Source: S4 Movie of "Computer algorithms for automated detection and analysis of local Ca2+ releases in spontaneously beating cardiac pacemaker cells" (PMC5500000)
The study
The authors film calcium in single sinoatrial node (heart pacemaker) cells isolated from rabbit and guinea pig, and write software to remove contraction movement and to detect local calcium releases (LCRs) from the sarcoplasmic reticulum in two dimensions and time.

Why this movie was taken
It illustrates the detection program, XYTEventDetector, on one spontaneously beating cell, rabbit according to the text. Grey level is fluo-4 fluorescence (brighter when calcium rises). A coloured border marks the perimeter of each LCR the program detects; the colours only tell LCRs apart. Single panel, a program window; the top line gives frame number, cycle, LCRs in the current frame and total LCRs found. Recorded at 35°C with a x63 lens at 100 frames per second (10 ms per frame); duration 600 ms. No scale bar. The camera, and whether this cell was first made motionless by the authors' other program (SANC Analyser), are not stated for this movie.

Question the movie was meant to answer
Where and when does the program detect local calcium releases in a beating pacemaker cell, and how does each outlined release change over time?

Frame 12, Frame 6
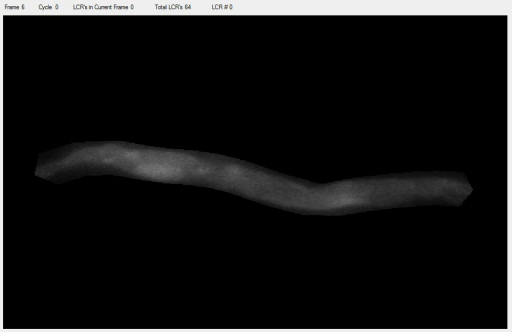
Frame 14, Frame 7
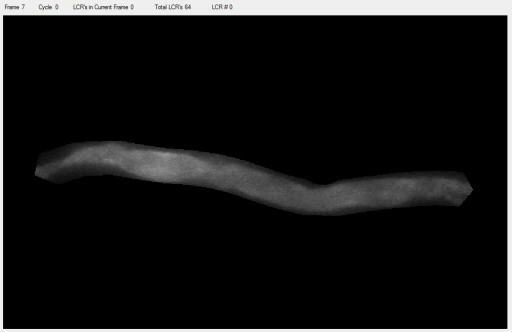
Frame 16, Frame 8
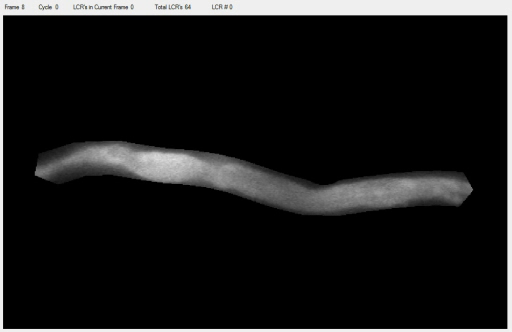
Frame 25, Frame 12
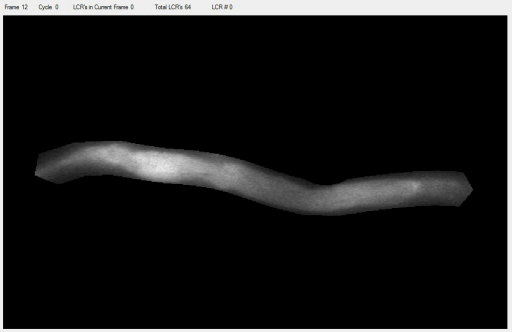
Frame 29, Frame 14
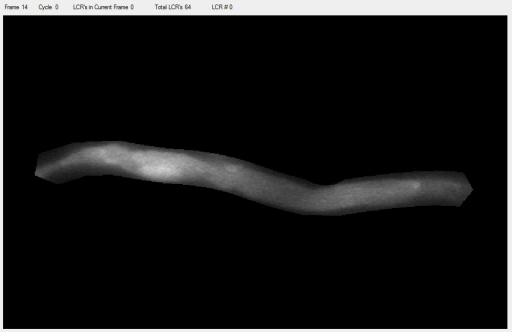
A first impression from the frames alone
The bend wavelet retraces the same stretch in the opposite direction on the next beat. Before the first beat a release ignites on the outer side of the bend and spreads both ways, its brightest part shifting toward the far end. Before the second, a release ignites near where that front ended and runs back toward mid-cell. RyR clusters can recruit neighbours (established), and a row of them can conduct either way. Reversal over one track suggests that the starting point depends on which cluster recovers first. Inference: the region where the first wavelet stopped may have released less and so been better loaded next time. A short excitable subsarcolemmal track would be a compact unit of pacemaker release.

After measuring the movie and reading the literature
A pacemaker calcium release swaps its starting point
In one rabbit pacemaker cell filmed over two beats, a calcium release at the cell's bend started in one place and spread both ways before the first beat, then started about 30 pixels away and ran back over part of that stretch before the second; one swap cannot tell a rule from chance.

The reversal is seen, but in one cell and as one comparison between two beats. What causes it is untested: there are no further fast-sampled beats of this cell, and no store-calcium, voltage or receptor-staining data.

Just before the first beat a small release appears on the outer side of the bend at x about 318-320 (clock 1) and widens both ways, its right edge moving about 10 pixels per 10 ms frame to x about 362 by clock 5. Its brightest point passes to a second bright spot near 342. Before the next beat, 320 is at rest while a faint release appears near 350 (clocks 34-35; clock 34 alone is close to noise). Its peak then moves through 341, 328 and about 315 while its right edge stays nearly still. The raw movie and the outline-free movie show the same, so neither coloured borders nor motion correction makes it. They are the same recording, so independent repeats are 0 of 4 movies opened.

The wording must be narrowed. The first event also ran left, so only x about 320-350 was crossed in opposite directions. Its front did not stop; the whole-cell transient overtook it. The last leftward steps of the second event overlap the next upstroke, when voltage may recruit release.

The simplest reading, inferred, is two neighbouring sites on a connected patch, either of which may fire first. Chance differences among preferred sites and recruitment between clusters are already reported for pacemaker cells.

The first reader proposed that the far end released less and was better loaded. Measurements are mixed. Diastolic release there was indeed smaller (1.87 against 3.38 in S4), but its transient peak was larger (3.34 against 2.96), so the total through the transient was nearly equal (22.4 against 21.4; S2 20.2 against 20.4) and decay was similar. It also re-fired after about 32 frames, against 37 at the first origin. Overall this weakens the loading idea without excluding it. One hint of history remains: the second-to-first transient ratio falls from about 1.15 at x=312 to 0.97-0.98 at x=350, as ordinary partial depletion or refractoriness would give. With two sites choosing at random, a change of leader is expected about half the time, so one swap decides nothing.

The source text, Figs 1-5 and 7 and both tables show no origin or direction by beat in the parts examined. Four literature searches found no scored reversal on one track, but were limited. A long 100 Hz recording of this patch, comparing each origin with the previous one, would decide.

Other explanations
1. History-dependent leader (the site that fired first leads less readily next time), about 15%. For: 1 of 1 comparisons swapped; the second/first transient ratio falls from 1.14-1.16 at x=312 to 0.97-0.98 at x=350, so earlier diastolic release goes with a smaller following transient. Against: n=1; equal sums and decay; all sites released again in the intervening transient.
2. Voltage-assisted recruitment late in diastole, about 10%. For: clocks 38-40 coincide with the upstroke; no voltage recorded in this cell. Against: the peak has already moved from 351 to 341 by clock 37.
3. Unrelated out-of-plane releases looking like one track, about 5%. For: wide-field image. Against: continuously moving edges.
4. Motion, outline or frame artefact, under 1%: same sequence in raw S2 and outline-free S3.

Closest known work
Nearest opened: PMC5612473 (passages), guinea pig: only preferred subsarcolemmal places release, and individual LCRs differ each cycle because activation is stochastic. Same: preferred sites, beat-to-beat change. Left as new: one measured change of origin with opposite spread over a shared stretch, in a rabbit cell.
PMC11592670 (opened, passages): clusters of mixed size, large ones start release and recruit smaller ones; models include refractory states. Same mechanism; no measured reversal in the passages read.
PMC3695077 (opened, passages): 2D imaging of cycle-to-cycle LCR timing in rabbit; timing, not origin or direction.
PMC5562330 (not opened; abstract): modelled LCR propagation, merges, separations.
PMC3429053 (not opened; abstract): modelled atrial ping waves.

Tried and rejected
Outline or motion-correction artefact: rejected using S3 and S2. Failed analyses, discarded: first kymograph caught the window border (4); first S3 frame matching was wrong (17). In the redone matching S3 clock 33 is missing and S2/S3 times are good to about one frame (19). S4 values at x about 245-295 are contaminated by outlines and unused (13). Equal-release test along the track: did not support the loading idea overall (26). S1 brightest-pixel search: dominated by noise and fixed bright spots, gives no direction test (26).

